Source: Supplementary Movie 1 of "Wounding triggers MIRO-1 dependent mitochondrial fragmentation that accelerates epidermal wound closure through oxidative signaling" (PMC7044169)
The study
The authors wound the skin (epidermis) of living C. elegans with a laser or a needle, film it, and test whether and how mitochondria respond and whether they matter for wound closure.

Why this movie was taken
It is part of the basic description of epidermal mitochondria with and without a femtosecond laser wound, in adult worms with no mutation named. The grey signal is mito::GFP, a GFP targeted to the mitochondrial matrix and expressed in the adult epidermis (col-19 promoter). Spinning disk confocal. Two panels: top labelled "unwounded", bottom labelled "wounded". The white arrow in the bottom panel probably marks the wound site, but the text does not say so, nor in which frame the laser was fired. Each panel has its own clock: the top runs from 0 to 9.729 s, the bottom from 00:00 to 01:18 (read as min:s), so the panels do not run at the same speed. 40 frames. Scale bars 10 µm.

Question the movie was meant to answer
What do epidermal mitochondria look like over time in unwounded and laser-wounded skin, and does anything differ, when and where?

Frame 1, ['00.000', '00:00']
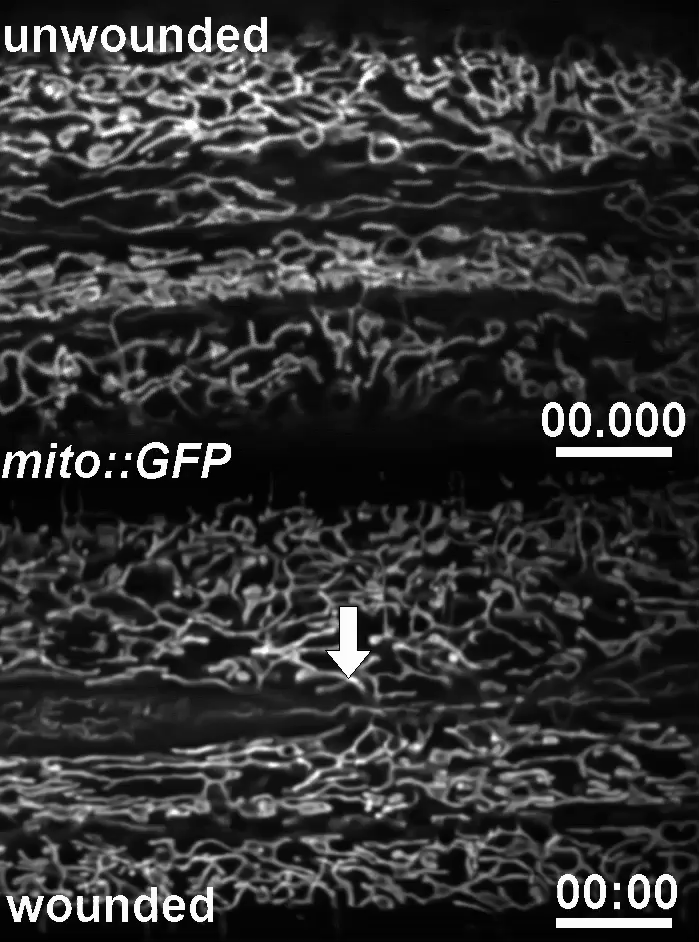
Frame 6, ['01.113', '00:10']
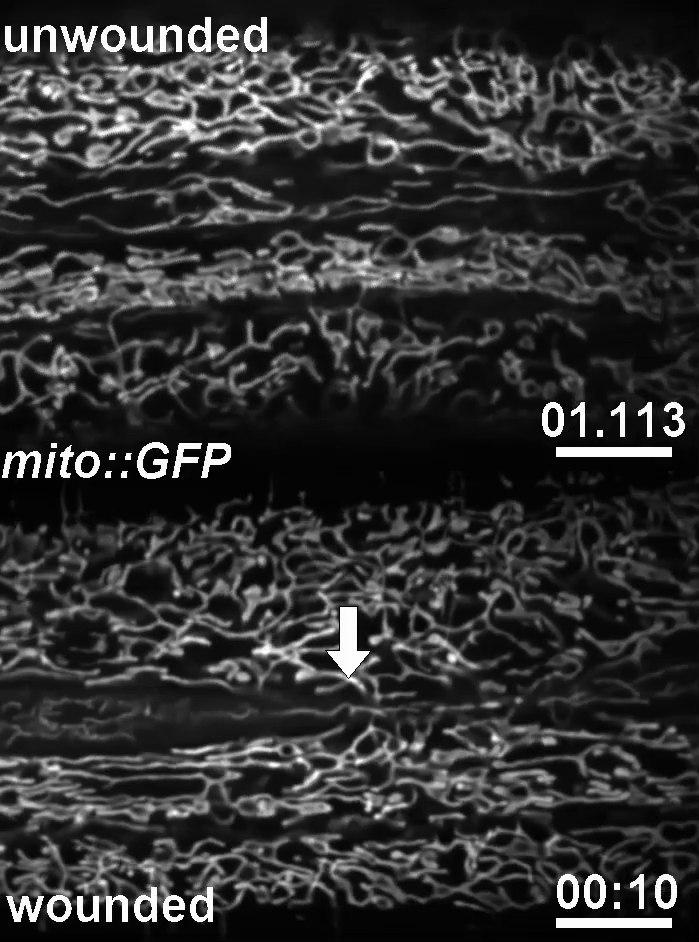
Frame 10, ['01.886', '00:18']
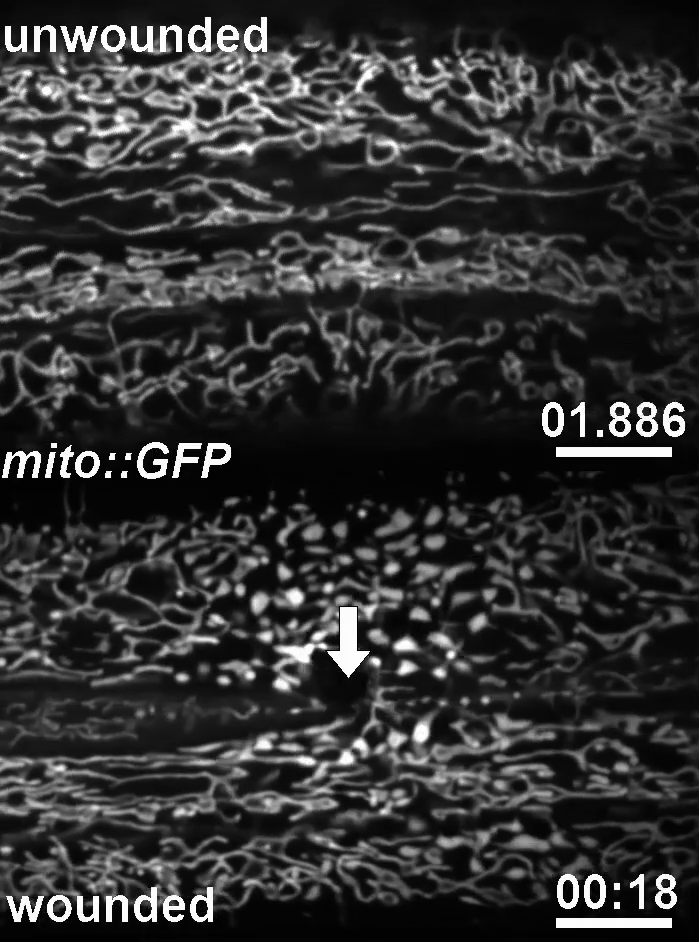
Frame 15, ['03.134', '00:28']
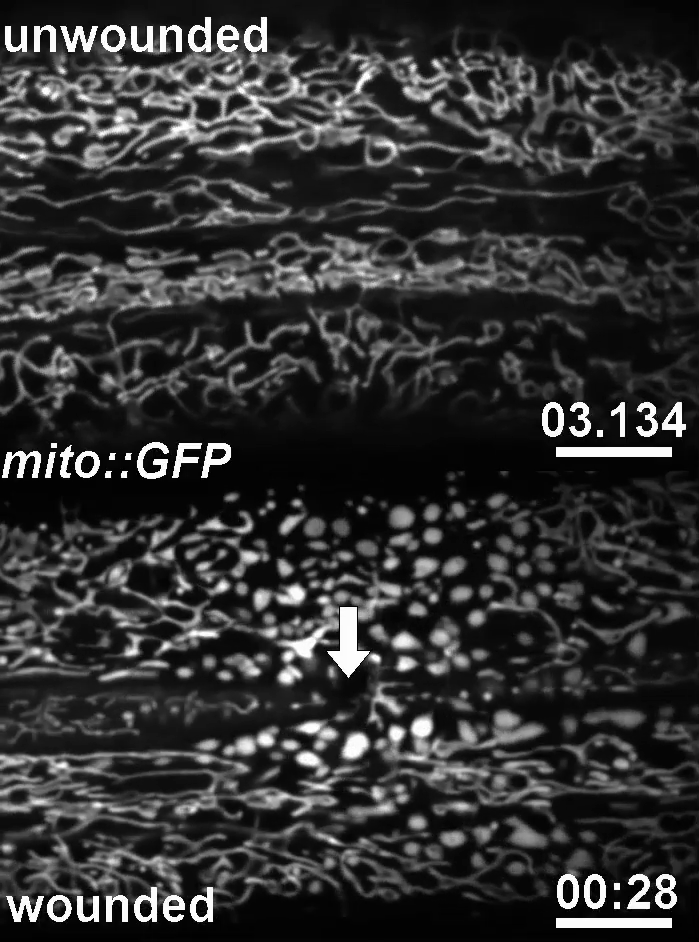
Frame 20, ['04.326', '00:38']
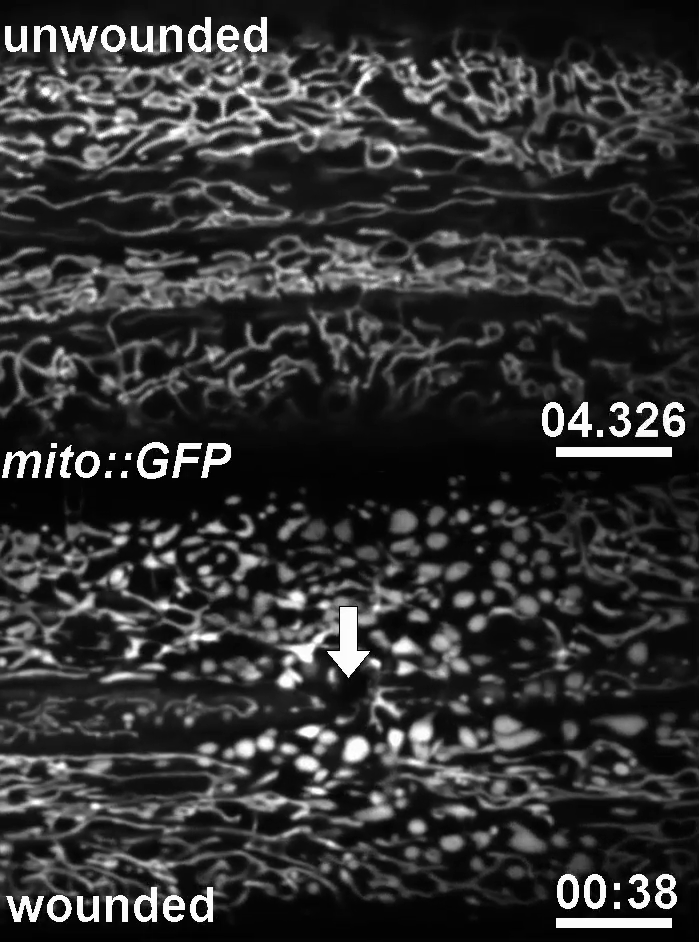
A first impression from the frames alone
The fragmentation front starts fast and then slows, so one speed of about 1 µm/s hides two phases. Seen: between 00:10 and 00:12 the altered zone reaches roughly 10 µm or more on one side, which needs several µm/s at least; the next 10 µm or so takes about 10-15 s. This revises the single average in the summary. Inference: a near-instant phase (pressure pulse, direct photodamage, or fast calcium entry) may be followed by slower spread, or one diffusing signal decelerates and organelles respond with distance-dependent delay.

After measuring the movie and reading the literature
Mitochondrial break-up spreads unevenly from a skin wound
In one laser-wounded worm, mitochondria about 9-11 µm away in one of three directions had changed within the first 2-second frame and the change then crept outward more slowly, but the other two directions did not follow that pattern and no other movie could confirm it.

Missing tests first: the two-phase claim needs sub-second sampling, a known firing time, a calcium or membrane marker, and repeat femtosecond or needle movies. None was available, so the mechanism is undecided.

I matched each small patch of the wounded panel to its pre-wound image, allowing for local movement, and recorded when the match was lost. Before the hit the match is near perfect.

Fast-then-slow appears in 1 of 3 sectors of one wound. In the upper left the front is at 11.5 µm in the first post-hit frame, 11.75 µm in the next, 14 µm at 00:18 and 19.5 µm at 00:28. A jump plus 0.54 µm/s fits better than constant speed or a square-root curve, with one extra parameter. Enlarged frames show tubules becoming beads, so it is not only movement.

Several measurements go against it. At a stricter threshold the first step is nearer 9 µm. The upper-left front later speeds up, from 17.25 to 27.25 µm in 8 s, while the tissue drifts. The upper right does not slow, though a tissue shift contaminates it. Below the wound, nearby tubules are stretched but still tubular in frames 7-8 and round about 2-6 s after those above. At the lower right, patches at 21-24 µm change before those at 9-12 µm. So the zone is anisotropic, and neither one speed nor one pair of speeds describes it. A symmetrical pulse alone is unlikely.

Robust repeats: 0 of 3 movies examined. UV wounds erase a wide area at once, and in Movie 5 the later slowing appears at one threshold and vanishes at another. The whole fast phase therefore rests on one interval; Fig. 1b shows '+0 s' intact, and a pause during firing cannot be excluded.

My preferred account, at about 0.4, is a rapid signal on the breached side, a slower organelle response farther out, and tissue geometry delaying other directions. Support is indirect: the spread needs Ca2+ and MIRO-1, and mitochondrial Ca2+ in this tissue spreads at about 7 µm/s.

The source text gives 'within seconds' then 5-10 min, and final distances averaged over directions; I viewed Figs 1 and 3 but read only the legend of Supplementary Fig. 1. The nearest opened paper, on fly laser wounds, already describes an immediate zone followed by slower calcium expansion. What is left as new is direction-dependent timing of mitochondrial shape change, from a single wound.

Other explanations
1) One decelerating diffusive signal (0.25). For: diffusion looks fast at first and the first step is a single frame. Against: worse fit upper left (rms 1.9-3.4 vs 0.7, fewer parameters), and it does not explain non-monotonic order in the right-hand sectors.
2) Clock/sampling artefact: imaging paused during firing, so the 2 s step hides a longer time (0.2). For: one interval spans the hit and the Methods passages read give no firing time. Fig. 1b '+0 s' shows an intact network. Against: reaching 11.5 µm at 0.54 µm/s would need about 21 s (inference from the fit).
3) Isotropic pressure pulse or photodamage as sole cause of the first zone (0.05). Against: tubules below the wound, nearer than rounded ones above, stay tubular at f7-8. Directional damage or a depth offset is not excluded.
4) Drift or focus as sole cause of the later front (0.1). Against: individual tubules become beads. For: tissue shifts at f10-11 and drift at f16-18 coincide with apparent front advances.

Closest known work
Nearest opened: PMC8476025, fly epithelium: immediate membrane-damage/calcium zone, then first calcium expansion of about 20 µm over about 15 s. Same fast-zone-then-slower-spread form; differs in being calcium across cells via gap junctions, not mitochondrial shape. PMC13655164 (opened): C. elegans epidermis, mitochondrial Ca2+ spread 7.26 ± 3.36 µm/s in wild type, 0.73 ± 11.57 in mcu-1; same tissue, different readout, UV laser. PMC7044169 (source, opened): same response, final extent and 'seconds' only. Abstracts only: PMC3629559 (calcium flash travelling as a wave, fly embryo); PMC13738708 (endothelial calcium wavefront that slows). Reviews PMC9712903 and PMC7855202 were seen in search, not opened. Left as new: only the direction-dependent timing of the mitochondrial shape change, from one wound.

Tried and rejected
Hessian blobness map: signal too small for onset. Compact-object fraction: merged blobs drop out, so not used for speed. First run on Movies 2 and 5 gave no output; the coarser rerun gives threshold-dependent answers. My first draft cited Movie 5 as slowing; that holds only at one threshold and is withdrawn. The field moves sharply at frame 28, so later frames were left out. The unwounded panel runs on another clock and is not a time-matched control.

